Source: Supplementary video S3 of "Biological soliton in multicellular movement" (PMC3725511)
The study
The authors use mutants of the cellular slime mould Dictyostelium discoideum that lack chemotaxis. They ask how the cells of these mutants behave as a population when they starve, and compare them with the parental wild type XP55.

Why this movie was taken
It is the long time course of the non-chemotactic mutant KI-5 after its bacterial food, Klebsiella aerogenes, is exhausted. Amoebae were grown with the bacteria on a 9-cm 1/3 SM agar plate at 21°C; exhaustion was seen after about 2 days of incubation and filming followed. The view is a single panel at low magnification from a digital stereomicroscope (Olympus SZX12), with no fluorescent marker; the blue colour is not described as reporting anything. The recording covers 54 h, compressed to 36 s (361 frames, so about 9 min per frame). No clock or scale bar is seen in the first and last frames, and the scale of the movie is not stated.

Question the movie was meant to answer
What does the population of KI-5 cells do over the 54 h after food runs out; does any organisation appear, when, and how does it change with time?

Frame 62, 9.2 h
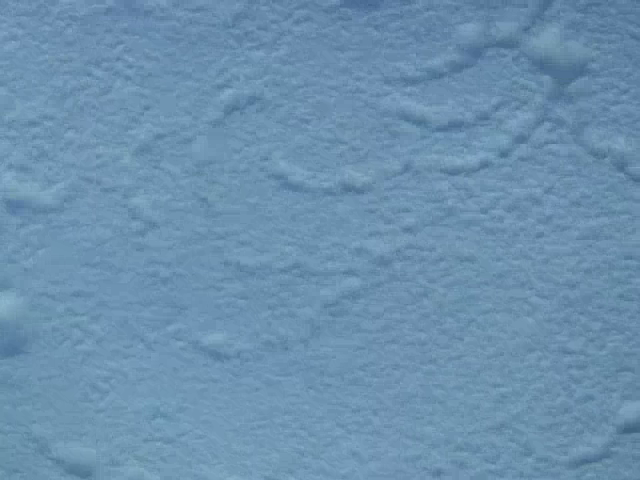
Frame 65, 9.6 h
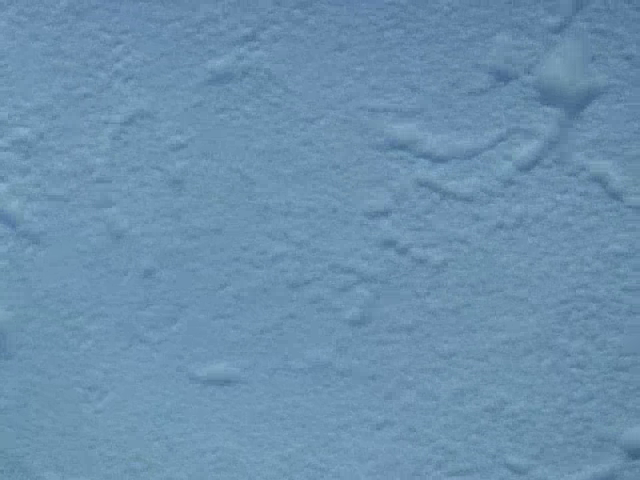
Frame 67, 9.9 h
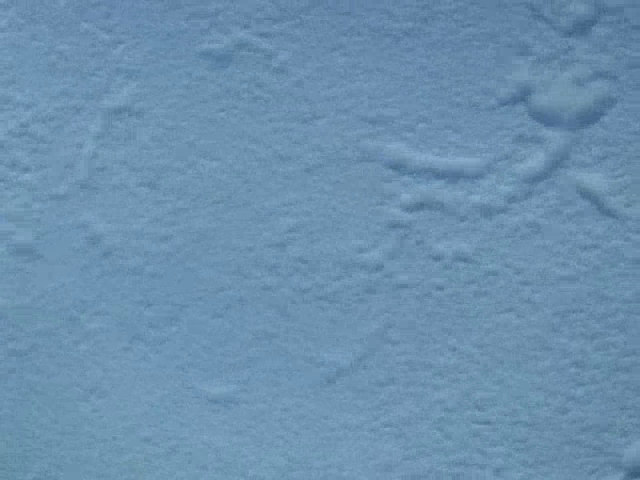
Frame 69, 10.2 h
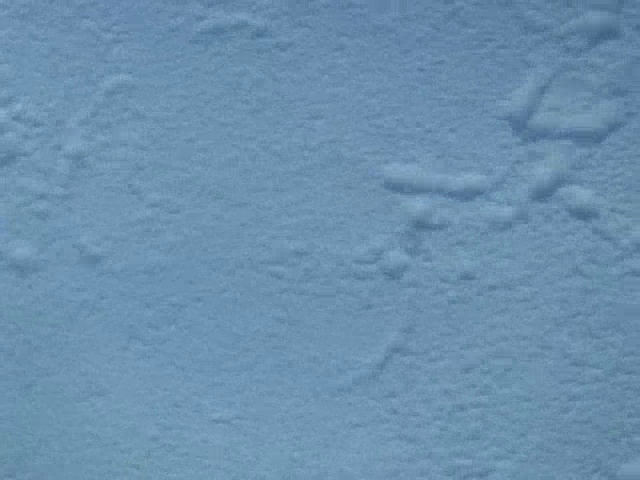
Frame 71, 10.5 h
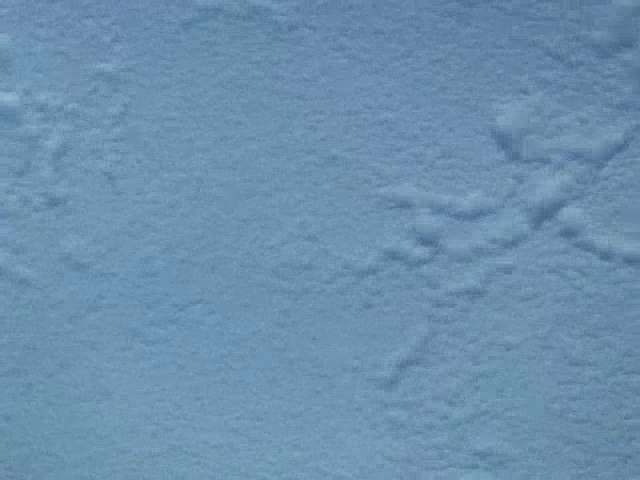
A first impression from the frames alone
Opposing fronts of non-chemotactic cells meet, overlap and both re-emerge on their old courses. Seen: at about 7.65 h two opposing fronts overlap as one thick ridge, and by 7.95 h there are again two, each on its former course. A thick and a beaded front go from touching to an X at about 17.4-19.4 h. Late clump rows cross at about 38.7-41 h. Cohesive groups would be expected to fuse, jam or deflect, as cells adhere on contact. Inference: the fronts behave like solitary waves of crowded, co-oriented cells. Passing of cells, exchange of cells and rebound look alike here because single cells are not resolved. That it recurs in thick and sparse fronts suggests a property of the collective state, not a single accident.

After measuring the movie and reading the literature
Crossing slime-mould cell waves: already the paper's claim
In starving slime-mould cells that cannot follow chemical signals, travelling ridges of cells meet, overlap and continue in both directions; this is clear in the authors' own collision movie and only partly measurable in this one, and it is the main result the paper already reports.

When Dictyostelium KI-5 cells, which cannot chemotax, run out of bacteria, they gather into ridges and rows that travel across the plate. The first reader saw opposing fronts meet, overlap and reappear on their old courses. In this movie that is only partly measurable. A strict test required both fronts to leave significant traces before and after the encounter. It found all four in 0 of 17 strips and both outgoing fronts in 5 of 17, four of these in the 17-20 h episode, where the incoming left-moving front was not detected. The late encounter of rows A and C gave no significant outgoing right-moving row in 3 strips. By eye, however, the kymographs show X-shaped traces in the early, middle and late episodes, and at 7-8 h two ridges become one at frame 52 and two again by frame 54, except near one end of the contact.

The test is not blind: in the authors' collision movie S4 it finds all four traces in 9 of 9 strips, and in a nearly empty stretch of S3 it gives 2 hits in 60. The fluorescent movie S13 shows one further collision with the same form. The wild type forms aggregates and fruiting bodies and the S5 mutant forms no fronts, so neither offers a crossing to compare.

The interpretation, solitary waves of crowded co-oriented cells, is the authors' own and stands in their title. Fig 1c shows the collision, and the text says that waves pass through each other. Fig 4 marks one cell that keeps its direction through a collision and one that reverses, so neither pure passing nor pure rebound fits. I did not track cells; the fraction doing each, and the mechanism, are untested here. The 2020 eLife study repeats that colliding KI bands appear to pass through each other and explains the bands by tail-following at contacts with turnover of cells. The finding is therefore already published.

One detail is not in the text I read. In S4 the emerging bands lie 10-23 half-pixels behind their extrapolated paths at 150 min in 5 of 5 strips, whereas a front that did not collide is off by -2 to 8 in 4 strips. Inference: crossing may cost roughly 12-27 min. It is a single collision; looser fits were unstable and the late S3 crossing shows no consistent lag, and the control front also slows and fades. The deciding test would measure delay over many crossings beside non-colliding neighbours, and count labelled cells that pass or reverse.

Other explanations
1) All cells pass: against it, 1 reversing cell in Fig 4; about 0.05. 2) All cells rebound, as the paper describes for Myxococcus ripples: against it, 1 cell in Fig 4 keeps direction. In one strip bright row A stays the brighter right-moving row after meeting faint B (2.99 to 2.68 against 1.22 to 0.64), but over 13 overlapping strips the brightness asymmetry in and out correlates only weakly (rho 0.36, p 0.22), so S3 does not decide; about 0.05. 3) In some S3 strips one front ends, or a different row takes its place, rather than crossing: allowed by the missing traces; about 0.25 for at least one episode, most likely late A/C. 4) Splice, drift or focal overlap: against it, gradual moving encounters in independent movies; about 0.01.

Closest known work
PMC3725511 (source, opened): the same strain, movies and claim; it uses S4 and S12-S13, not S3, as the collision example. Nearest other: PMC7213982 (eLife 2020, passages opened): KI bands 'appear to pass through each other, retaining their shapes', with gradual alignment probably from weak reorientation on collision, and contact following as the mechanism. Left as new against both: only a possible delay in one collision. PMC13710842 (passages opened): KI bands forming spirals and two-cell alignment; no band crossing in the passages read. PMC3459850 (search listing only, not opened): Myxococcus rippling with cell reversals.

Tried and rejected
Front identity by brightness: not significant. First S4 extrapolation unstable, redone with constrained fits and a control front. Null from other places in the same movie: contaminated by real fronts and failed its positive control. First version of the shift test gave no output and was rewritten. First early kymographs were saturated. Speed: with the printed 1 mm bars, S4 and S3 fronts move at about 10 um/min along x, against about 20 um/min in the text and 0.5 um/s in PMC7213982; it depends on a small scale bar, so noted and not claimed.

